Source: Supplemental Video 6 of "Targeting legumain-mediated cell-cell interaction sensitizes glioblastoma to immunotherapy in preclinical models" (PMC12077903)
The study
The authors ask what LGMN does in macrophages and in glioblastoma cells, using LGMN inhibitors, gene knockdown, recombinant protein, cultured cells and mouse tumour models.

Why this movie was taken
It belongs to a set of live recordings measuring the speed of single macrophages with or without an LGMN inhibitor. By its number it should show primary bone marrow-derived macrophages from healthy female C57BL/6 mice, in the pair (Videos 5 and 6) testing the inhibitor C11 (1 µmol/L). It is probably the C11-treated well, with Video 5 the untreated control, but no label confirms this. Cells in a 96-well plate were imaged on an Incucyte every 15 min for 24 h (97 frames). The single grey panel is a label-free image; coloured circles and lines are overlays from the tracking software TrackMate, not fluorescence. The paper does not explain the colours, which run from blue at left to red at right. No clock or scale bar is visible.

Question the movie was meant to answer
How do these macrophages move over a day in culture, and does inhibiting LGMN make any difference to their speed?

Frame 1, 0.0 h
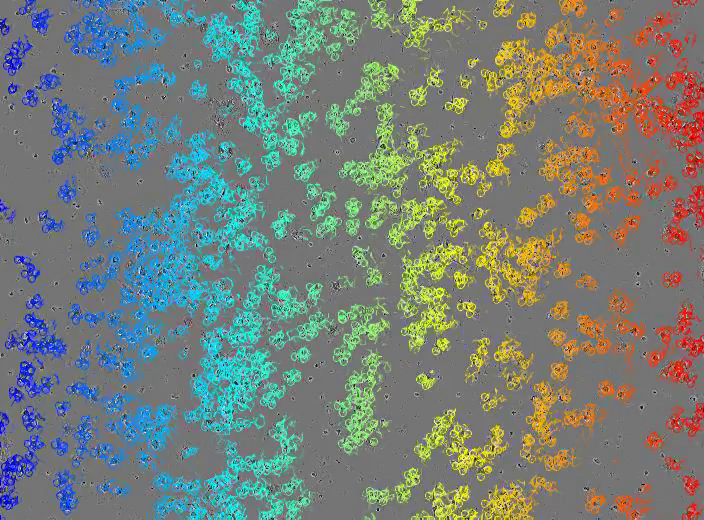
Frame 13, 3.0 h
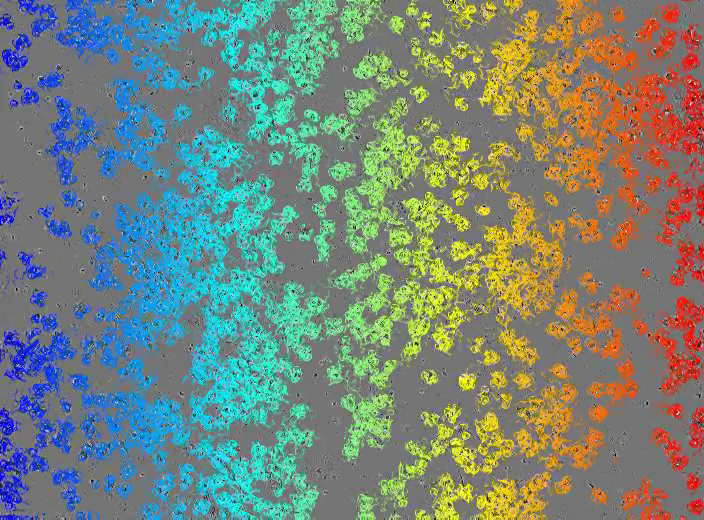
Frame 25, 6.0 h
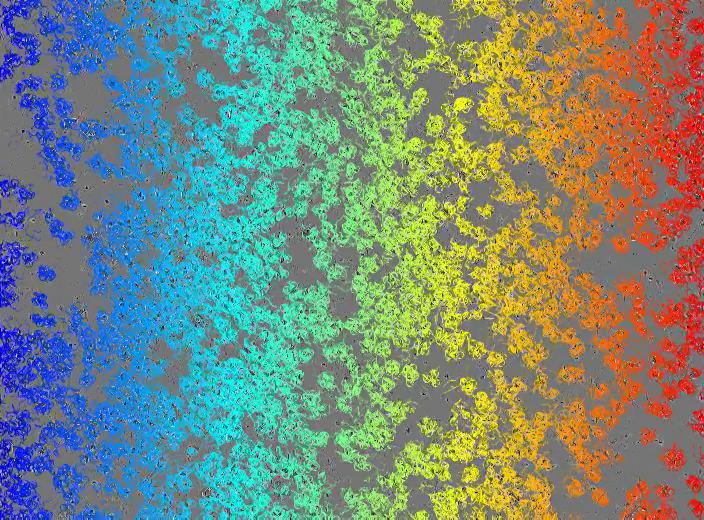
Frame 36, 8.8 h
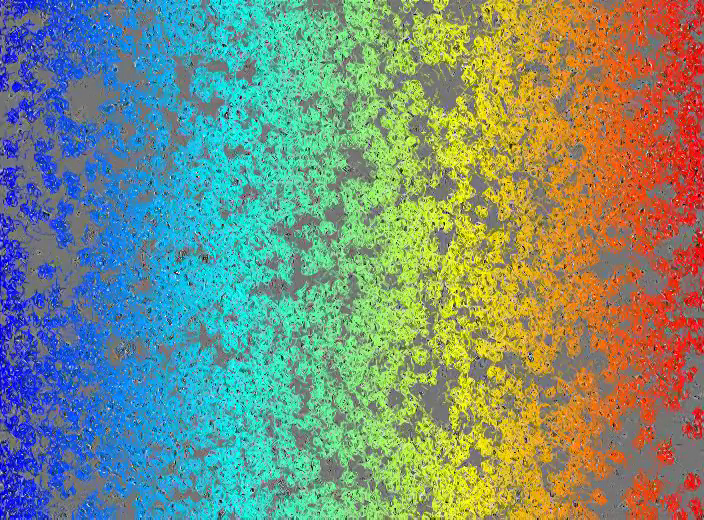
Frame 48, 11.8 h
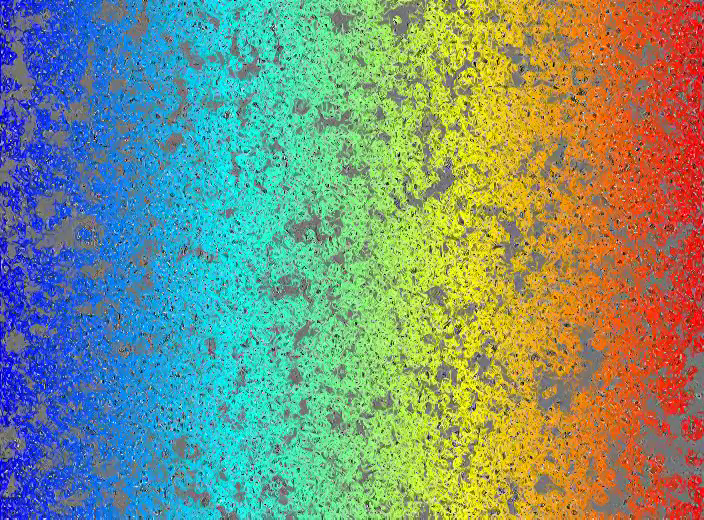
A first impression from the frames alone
Isolated cells carry rosettes of several tracking circles, so tracks may follow subcellular texture. Seen: in the first hours isolated compact objects are each ringed by several overlapping circles with short tangled paths around a dark centre. Inference: many rosettes are probably single macrophages whose ruffles, nucleus or vacuoles are detected separately. If so, the measured speed mixes membrane ruffling and switching between detections with whole-cell migration, and an inhibitor that altered granularity or ruffling could change apparent speed without changing translocation. Some rosettes may instead be real small groups.

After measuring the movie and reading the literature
Tracking circles outnumber the isolated objects they mark
In this movie the tracking software usually draws two to five overlapping circles on each isolated object, so the plotted "single-cell speed" may mix detection jumps and edge ruffling with real cell movement, but without stained nuclei this cannot be proved.

The test that would settle this, nuclei against circles in the same cells, cannot be run: the movie has no nuclear stain, no scale and no overlay-free image. What follows is what can be seen, then what is inferred.

Seen: isolated objects carry several overlapping tracking circles. In Video 6, 175 of 223 isolated group-frames hold more than one circle, most often two to four, in an outline about 17 px wide. The same holds for 244 of 326 in Video 5, 223 of 281 in Video 7 and 236 of 301 in Video 9, the last being THP1 cells. These are repeated views over nine frames, not separate cells. Presumed controls show it, so it belongs to the method and not to C11.

Inferred: macrophages are flat, ruffling and textured, so a fixed-size spot detector can fire on several parts of one cell. Circle number changes in 66-73% of steps, although my ring detector's own errors inflate that by an unknown amount. One Video 7 object, by eye, keeps its outline while its circles rearrange over eight frames. I put multiple detection of single cells at about 65% for a large share of rosettes. Real small groups remain possible, because unmarked bodies nearby are only about 5 px wide.

Against a strong reading: circles one frame apart lie closer (2.36 px) than in a shifted null (3.22-3.55 px), so linking is not random. Their later loss of local position partly reflects rosette movement: the 16 followed rosettes moved 3-7 px net in two hours. The tracks therefore contain real migration, and the false share is unmeasured.

The reader's further step, that an inhibitor could alter speed through granularity or ruffling, is untested. Density is a simpler confound. The presumed treated wells hold 2.4 and 2.9 times more circles, and a null with no cell motion is 9% and 15% shorter there. But matching for crowding leaves Video 8 6-12% below Video 7 in all bins, and Video 6 5-7% below Video 5 in the sparser bins. That counts against density explaining everything. There is one presumed well per condition.

The passages read in the paper give no detector settings or spots-per-cell check. Its axes say "inch/frame" for values near 0.1 in RAW264.7 and near 6-7 in BMDM and THP1, probably mixed units. Transwell and knockdown results described in its text support the biology separately.

Noise from cytoplasm-based label-free tracking and over-detection of spreading immune cells are already published. This is an artefact of a known kind; only the counts in these videos are new.

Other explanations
(1) Rosettes are real groups of small cells, each circled once: about 30%. FOR: small 5-px bodies; clusters clearly exist. AGAINST: circles overlap by about half and their number flickers within 15 min. Not excluded.
(2) Circles are fading track history: under 5%. Trails are lines; whole circles change position every frame.
(3) Density, not drug, lowers measured speed: possible, weak. FOR: presumed treated wells have more circles (V6 950 vs V5 398; V8 1555 vs V7 542); nearest-circle step is shorter there (2.36 vs 2.54; 2.13 vs 2.43 px) and so is a shifted null (3.54 vs 3.90, 9%; 3.11 vs 3.68, 15%). AGAINST: after matching crowding, V8 stays 6-12% below V7 in all 4 bins (2.36/2.33/2.11/2.11 vs 2.67/2.54/2.36/2.24), and V6 is still 5-7% below V5 in the 2 sparser bins (2.43/2.48 vs 2.60/2.60), with little or no gap in the 2 denser (2.40/2.13 vs 2.43/2.13). One presumed well per condition; nearest distance is not TrackMate linking.
(4) Real slowing by inhibitor: compatible with those matched gaps and with the Transwell and knockdown results described in the paper.

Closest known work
Nearest: PMC10752880 (CellTraxx 2023; opened): Cellpose+TrackMate gives slightly higher velocity than nuclear-like segmentation or manual tracking; the authors attribute noise to the cytoplasm moving more than the nucleus. Same: label-free cytoplasm detection adds apparent movement. Differs: one outline per cell, not several spots.
PMC6397148 (AMIT-v2; opened): spreading immune cells tend to be over-detected and tracks fragment.
PMC7670479 (StarDist+TrackMate; opened): accurate segmentation is the hard step; nuclear labels or trained models help.
PMC7996888 (opened): follows points on the wound edge on purpose.
PMC6858693 (not opened, search hit): speed estimates depend on location error, in animal tracking.
Left as new: only the count of circles per isolated group in these particular legumain videos.

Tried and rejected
Overlay-free view of the cells: not attempted beyond viewing raw crops; the compressed overlay hides the cells. Unmarked bodies as a one-body-one-position control: failed, my detection was unstable (nearest step 2.8-21.6 px). Rosette-centre displacement per frame as true cell speed: rejected, dominated by changing circle number; in Video 6 (n=2) it does not grow with lag. Path against net displacement as proof of false movement: rejected, a random walk gives the same. Decorrelation with lag as proof of switching: rejected, rosette movement contributes. First detector run gave no output. Duplicate frames: none seen; smallest mean difference between consecutive frames is 18.5 (Video 6) and 11.2 (Video 5) grey levels. No micrometre claims, as scale is unknown.

